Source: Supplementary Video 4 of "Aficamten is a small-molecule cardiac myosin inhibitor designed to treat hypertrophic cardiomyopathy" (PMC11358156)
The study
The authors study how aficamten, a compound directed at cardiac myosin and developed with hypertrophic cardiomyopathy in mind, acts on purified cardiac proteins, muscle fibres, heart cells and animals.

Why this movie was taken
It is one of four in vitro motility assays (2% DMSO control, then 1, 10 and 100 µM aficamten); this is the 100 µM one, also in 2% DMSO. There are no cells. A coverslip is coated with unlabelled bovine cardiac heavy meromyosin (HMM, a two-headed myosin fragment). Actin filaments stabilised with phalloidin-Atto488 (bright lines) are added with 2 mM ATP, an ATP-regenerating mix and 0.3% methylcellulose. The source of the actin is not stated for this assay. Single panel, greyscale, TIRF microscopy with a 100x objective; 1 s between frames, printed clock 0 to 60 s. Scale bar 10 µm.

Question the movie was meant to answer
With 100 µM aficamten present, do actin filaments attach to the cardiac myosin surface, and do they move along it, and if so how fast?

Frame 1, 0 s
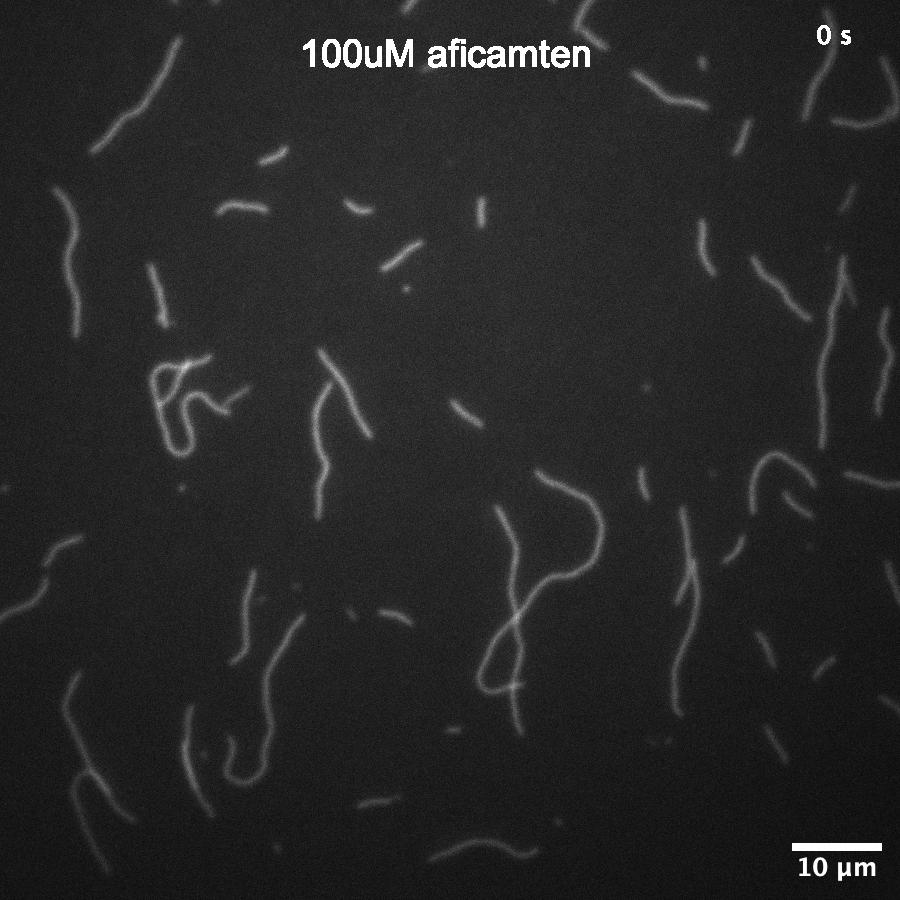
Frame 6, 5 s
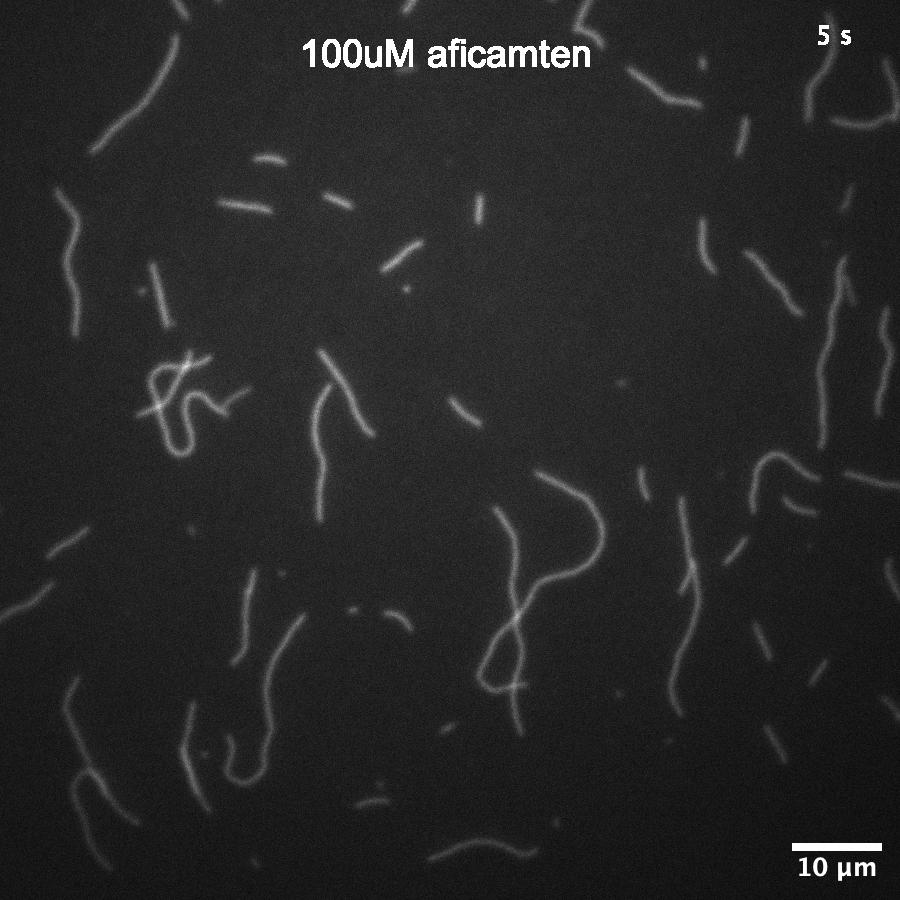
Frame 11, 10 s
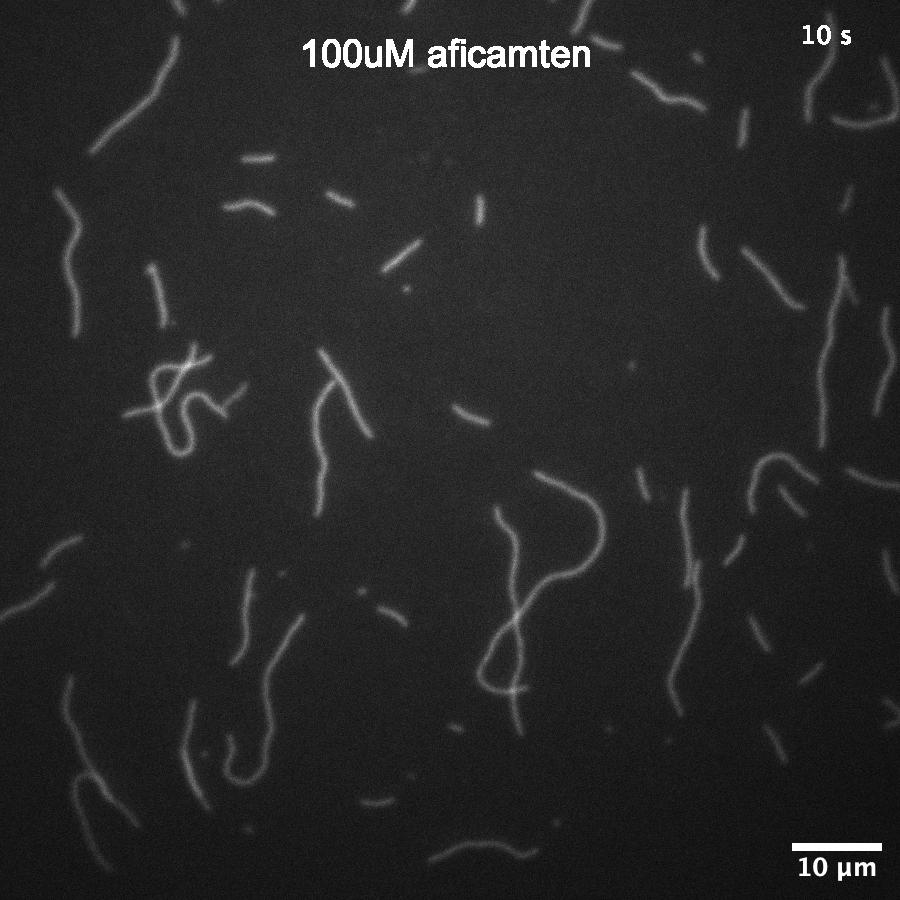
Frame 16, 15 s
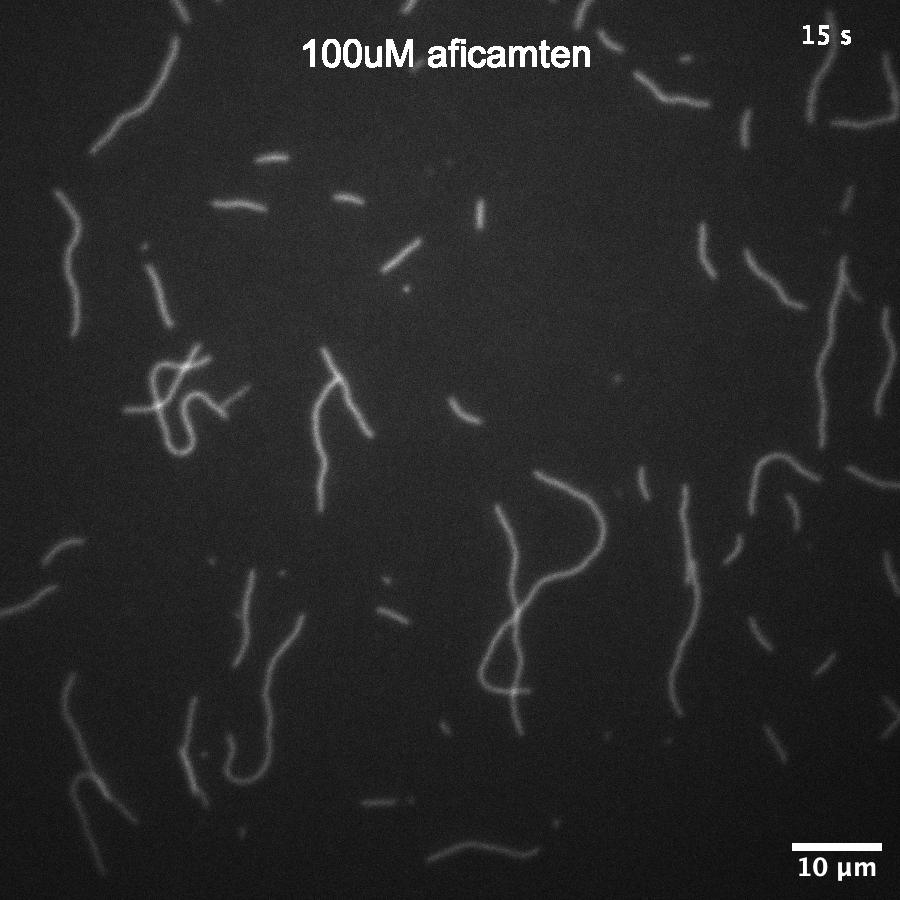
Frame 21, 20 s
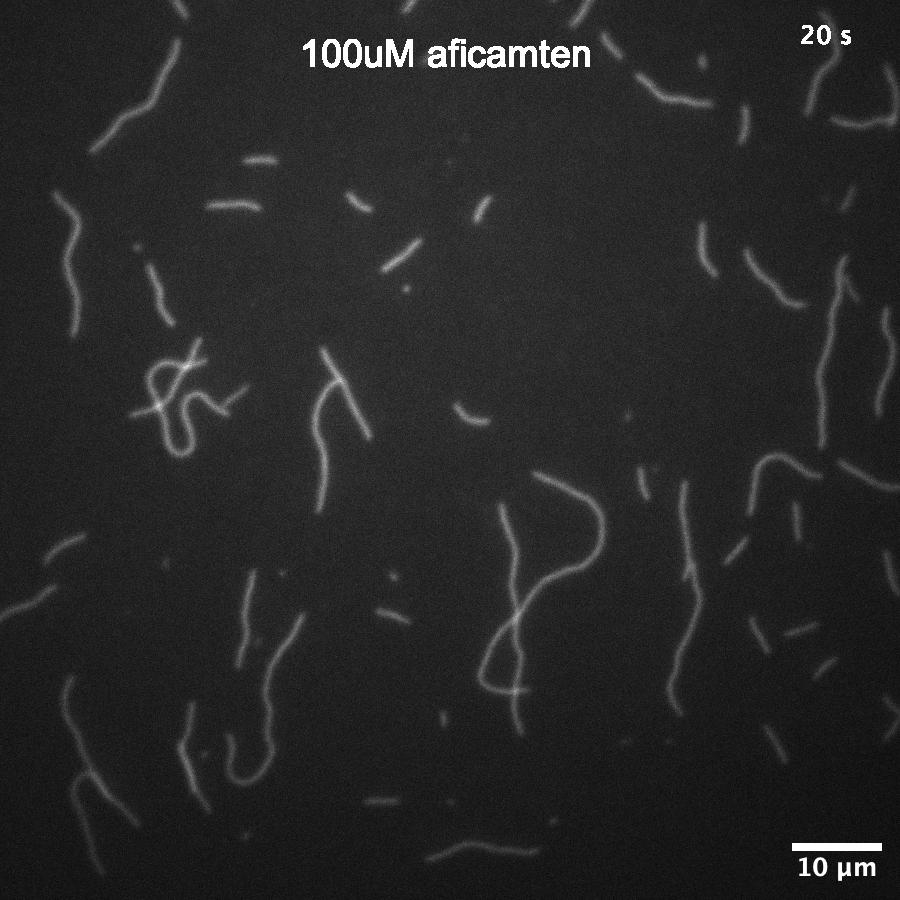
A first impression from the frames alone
A filament slides about 4.5 µm away from its partner until their overlap is gone and the pair looks like one continuous filament. Seen: the upper filament of about 10 µm moves away from its partner along its axis, mainly before 15 s and after 44 s. The roughly 4 µm of overlap is lost by 60 s. Known: methylcellulose crowding favours side-by-side overlap, so losing overlap runs against the expected passive pull. Inference: a few uninhibited heads may drive a mid-length filament at about 0.07 µm/s, or a biased-looking diffusion run occurred. Whether sliding stops at zero overlap, or the ends stay joined, is unknown because the movie ends there. This is the strongest candidate for residual motor work at 100 µM.

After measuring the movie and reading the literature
One drifting actin filament on drug-inhibited cardiac myosin
With the heart-muscle motor blocked by a high dose of aficamten, one 11 µm actin filament still crept about 5 µm along its own axis in a minute and left its partner, and one recording cannot tell random thermal wandering from weak leftover motor activity.

What decides the cause cannot be tested here: no ATP-free or HMM-free control, no polarity mark, no longer recording. What is seen is one filament in one movie.

In 100 µM aficamten, actin filaments lie on cardiac heavy meromyosin and the paper plots 'No movement detected'. Yet an 11 µm filament slides 5.0 µm along its axis in 60 s while its partner stays nearly still. Stage drift is under 0.1 µm and length is constant by eye, so it moved and did not grow. The pair starts as a Y with a splayed tail, not a zipped bundle, and ends tip to tip. The slide is not one-way: it stalls from 13 to 32 s and runs back 1.5 µm from 36 to 40 s.

I traced filaments in all four movies and compared drift with diffusion. The method finds real gliding at 0, 1 and 10 µM (drift statistics 17-79). Here the mobile filaments mostly wander (median exponent 0.75), and the target scores 4.7. Diffusion alone gives its 5 µm with p = 0.02-0.05, or 0.26-0.55 when it is the best of about 15 mobile filaments.

Several results go the other way. None of 34 other traced objects travels 4 µm net, and 9 of 11 other long ones are pinned. The target's steady-looking progress (net/range 0.99) is likelier with drift (0.14-0.16) than without (0.02). Most importantly, simulation shows that the reversal does not separate the models. At 10 µM, where motors work, only 4 of 12 long filaments move much, so a moving minority is no argument against motors.

A second filament, in the left cluster and missed by the tracer, slides out 3.7 µm with a 1.35 µm reversal and a diffusive exponent of 1.04. So the target is not the only long-range mover, which favours wandering. The two tracks look alike over long times, but their 5 s increments correlate no more than chance.

I therefore favour passive axial wandering (about 66%) over weak residual drive (about 28%). The nearest opened paper reports a nonzero speed plateau at high blebbistatin, so residual sliding under an inhibitor would not be a new kind of finding. Paired filaments sliding on each other are also known, toward more overlap with anillin. Extended Data Fig. 8, Fig. 3, the Methods passages, the supplementary tables and one Reporting Summary page do not mention this event. What is new is one ambiguous track; interest is low.

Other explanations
(1) Weak residual drive by a few active heads, plus diffusion: about 28%. FOR: drift fits somewhat better (above); speed 0.083 µm/s lies among the slower movers at 10 µM (0.05-0.16 µm/s), some of which have equally weak drift statistics (1.4-5). At 10 µM only 4 of 12 long filaments exceed 1.5 µm range, so a mobile minority is normal even with working motors. AGAINST: no shared drive among the other filaments; clear gliders give far stronger statistics; polarity unknown; n = 1.
(2) Unbending or contact force at the Y: about 4%. It could help the early phase; motion goes on after the tail has straightened.
(3) Common disturbance such as flow: about 1-2%. The second mover's position correlates with the target's (0.77), but smooth random tracks correlate easily; 5 s increments correlate at 0.31, below the 95% chance level of 0.46. The 12 s increments (0.68) were not tested against chance. The two move in different directions and most neighbours stay put.
(4) Growth, joining or severing: under 1%. Whether the ends join after 60 s is unknown.

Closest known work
Nearest: PMC6050972 (passages opened): blebbistatin in an HMM motility assay with methylcellulose; velocity plateaus at a nonzero value at high drug. Same: inhibited myosin II with residual sliding. Differs: different inhibitor and HMM (control speed about 10 µm/s), population velocity, no intermittent single track.
PMC8319318 (passages opened): paired actin filaments; with anillin, mobile filaments diffuse along partners or slide to increase overlap; without anillin in 0.1% methylcellulose they neither bundled nor slid. Same: axial sliding of one filament on another. Differs: crosslinker, no myosin, opposite direction.
PMC2443286 (passages opened): methylcellulose bundles 9.5 µM actin above 0.2%. Differs: far denser actin than the 50 nM here, so a strong pull to overlap is not assured.
PMC13127578 (passages opened): mavacamten lowers the number of moving filaments on cardiac HMM; no axial-diffusion analysis in the passages read.
PMC5524339 (passages opened): intermittent sliding with non-motile mutant myosin mixed in.
Left as new: only this single-filament track at 100 µM aficamten. Passive axial Brownian motion of actin on weakly binding myosin is known from memory; no paper was opened for it.

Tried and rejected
Using the reversal as evidence against a motor: rejected after simulation. Sideways scatter as a discriminator: not informative. Intensity-based overlap length: not usable, since splayed and stacked tails differ in brightness. The tracer merges the target pair into one 26.6 µm object (net 2.35 µm, drift LRT 3.7) and skips crossings, so the target and the cluster filament were tracked in chosen windows; the counts of 34 and 11 miss crossing filaments. One other filament had a drift LRT of 6.5 (7.1 µm long, 1.3 µm net over 31 frames): about one such value is expected in 19 tests, but it also goes in the motor's favour. Drift, brightness change and repeated frames were rejected as causes. My earlier 'about 13 long filaments' is corrected to 11 others. The 0 and 1 µM movies were not scored for overlap loss.

